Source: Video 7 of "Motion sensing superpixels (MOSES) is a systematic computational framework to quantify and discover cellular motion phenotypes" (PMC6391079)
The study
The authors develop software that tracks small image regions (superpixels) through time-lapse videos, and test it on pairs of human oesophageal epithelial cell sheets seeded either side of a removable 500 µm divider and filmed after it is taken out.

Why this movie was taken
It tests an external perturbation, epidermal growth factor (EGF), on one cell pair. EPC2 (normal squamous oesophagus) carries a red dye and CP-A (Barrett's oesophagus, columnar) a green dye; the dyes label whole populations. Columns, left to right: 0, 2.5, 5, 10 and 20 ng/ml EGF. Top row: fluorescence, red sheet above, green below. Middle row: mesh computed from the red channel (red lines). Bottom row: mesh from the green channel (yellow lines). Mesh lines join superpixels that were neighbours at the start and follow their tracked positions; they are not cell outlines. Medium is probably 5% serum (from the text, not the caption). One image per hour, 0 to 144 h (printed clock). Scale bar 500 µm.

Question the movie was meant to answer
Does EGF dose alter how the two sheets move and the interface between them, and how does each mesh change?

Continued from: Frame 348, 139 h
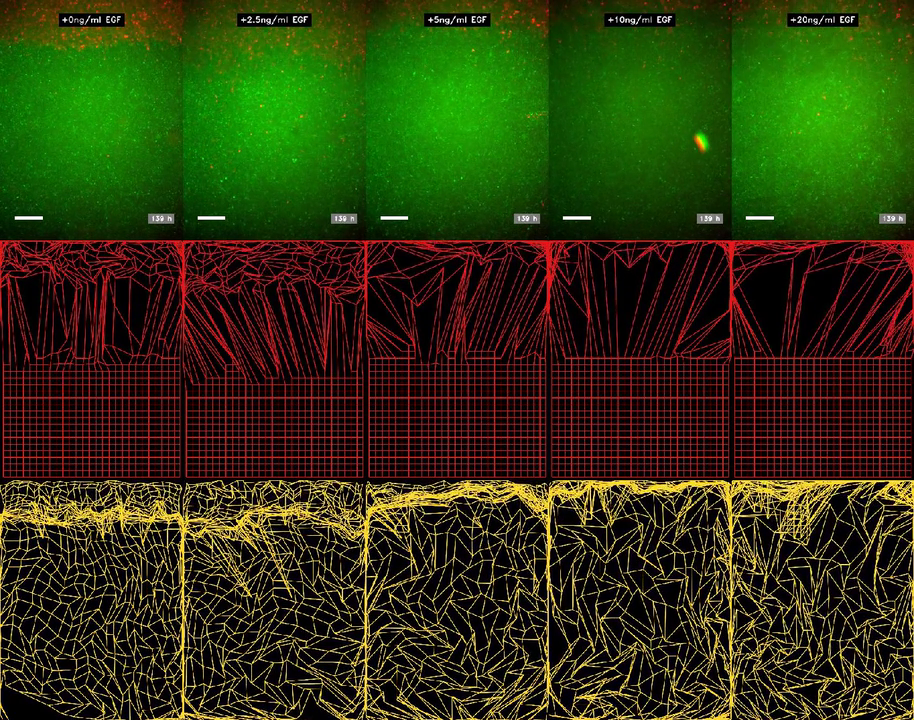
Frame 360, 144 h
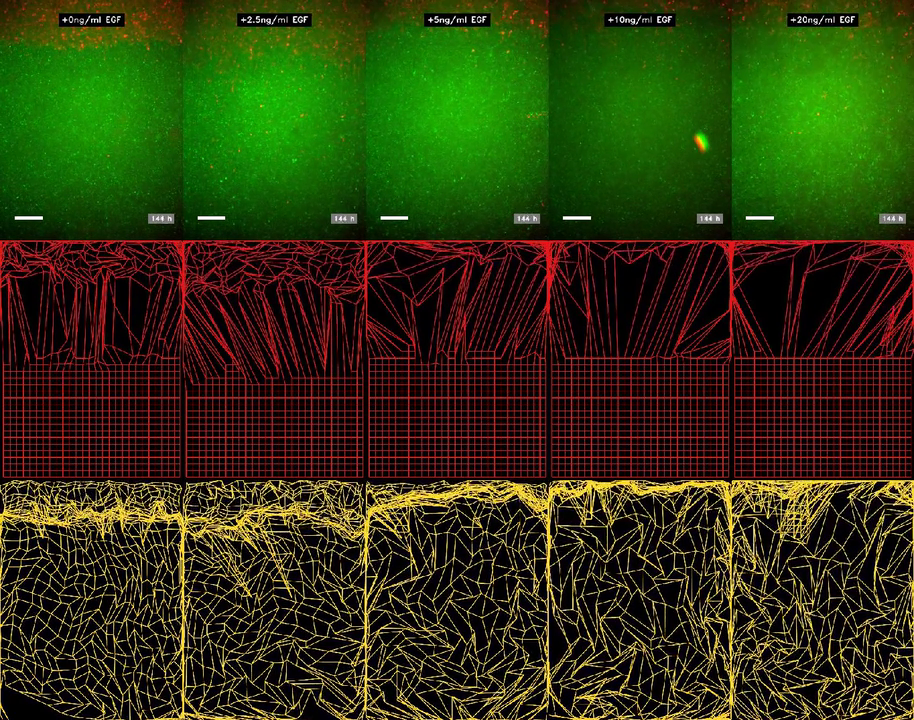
The system changes little over these last 5 h: interfaces and both meshes stay fixed at 0, 2.5, 5 and 10 ng/ml, so cell movement there has almost ceased. At 20 ng/ml the cells near the field edge still creep forward at about 6 µm/h, some 30 µm, so this well ends without having reached a resting boundary.

The untreated EPC2 and CP-A sheets end with a sharp, nearly straight boundary that has held for about 70 h. It settled while CP-A at 10 and 20 ng/ml was still advancing, so general ageing of the cultures is an unlikely cause; crowding and contact restraint fit better. At 2.5 ng/ml the arrested margin remains blurred. At 5 ng/ml a boundary has also held for about 50 h, roughly half a millimetre from the field edge. At 10 and 20 ng/ml CP-A fills nearly the whole view, leaving only sparse EPC2 near the field edge.

The CP-A mesh ends fairly regular without EGF and increasingly tangled with dose, recording less coordinated neighbour movement. EGF probably prolonged motility and loosened junctional coupling, but neither was measured, and each dose is one well with unequal starting conditions.

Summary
Two epithelial sheets compete for space: CP-A crawls and pushes, EPC2 yields, and contact and crowding restrain both. CP-A closed the gap largely alone by about 19 h, then displaced EPC2 at every dose. At 34–45 h the push was graded, from about 300 µm at 0 and 2.5 ng/ml to 150 and 100 µm at 10 and 20 ng/ml, where fronts were ragged. From about 40 h CP-A behind the untreated and 2.5 ng/ml fronts turned round, and rearward flow spread toward the interface while the front still advanced.

The dose order then reversed. The untreated front stopped at about 72 h, some 1.2 mm inside former EPC2 territory, and stayed sharp. At 2.5 ng/ml the front stalled at about 65 h, gave back 100 µm or more, and settled blurred by about 90 h. CP-A stopped at about 90 h at 5 ng/ml and 117 h at 10 ng/ml, and still crept at 144 h at 20 ng/ml. EGF probably prolonged motility through EGFR signalling and loosened junctional coupling; crowding probably halted both sheets. Neither mechanism was measured.

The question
Largely answered for these wells. EGF was associated with slower early displacement, later arrest and a less orderly interface. The 45 h frame shows the early lag; 72 h shows sharp versus blurred margins; 85 and 103 h show arrest at 0 and then 5 ng/ml while higher doses advance. Stable boundaries form in view at 0, 2.5 and 5 ng/ml. The EPC2 mesh retreats and stretches at all doses, collapsing most at 10 and 20 ng/ml. The CP-A mesh stays fairly regular without EGF and tangles with dose; neighbours were already less aligned at 10 and 20 ng/ml before 34 h. One well per dose, unequal starting conditions and the field edge prevent a firm dose-response. An untreated pair with dyes swapped, in another movie of this study, also stopped at about 75 h, so the untreated arrest is repeatable and not a dye effect.

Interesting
1. High EGF went with slower early displacement but longer advance. EGF sets jammed keratinocyte sheets moving through EGFR, ERK and AKT (PMC12866692), so delayed arrest is plausible; EPC2 may also cope poorly with high EGF, which reduced its organoid formation (PMC11430971). Confidence is moderate in the pattern, low in the cause. Test with replicate wells, ERK reporters in each line, and EGFR knockdown in one line at a time.

2. CP-A reversed from the rear forward while its front still advanced, and at 2.5 ng/ml both sheets then recoiled. Growth pressure or elastic recoil could do this. Confidence is high in the flow, low in the cause. Test with division blockers, traction maps and a field wide enough to show both sheet ends.

3. The 2.5 ng/ml front arrested without becoming sharp, with EPC2 specks left among CP-A, so arrest and segregation may depend on different processes. Specks could be living cells, overlying cells or debris, and this well began with overlap. Confidence is low to moderate. Test with clean gaps, nuclear labels, caspase markers, E-cadherin and actomyosin imaging, and laser cuts of the boundary.

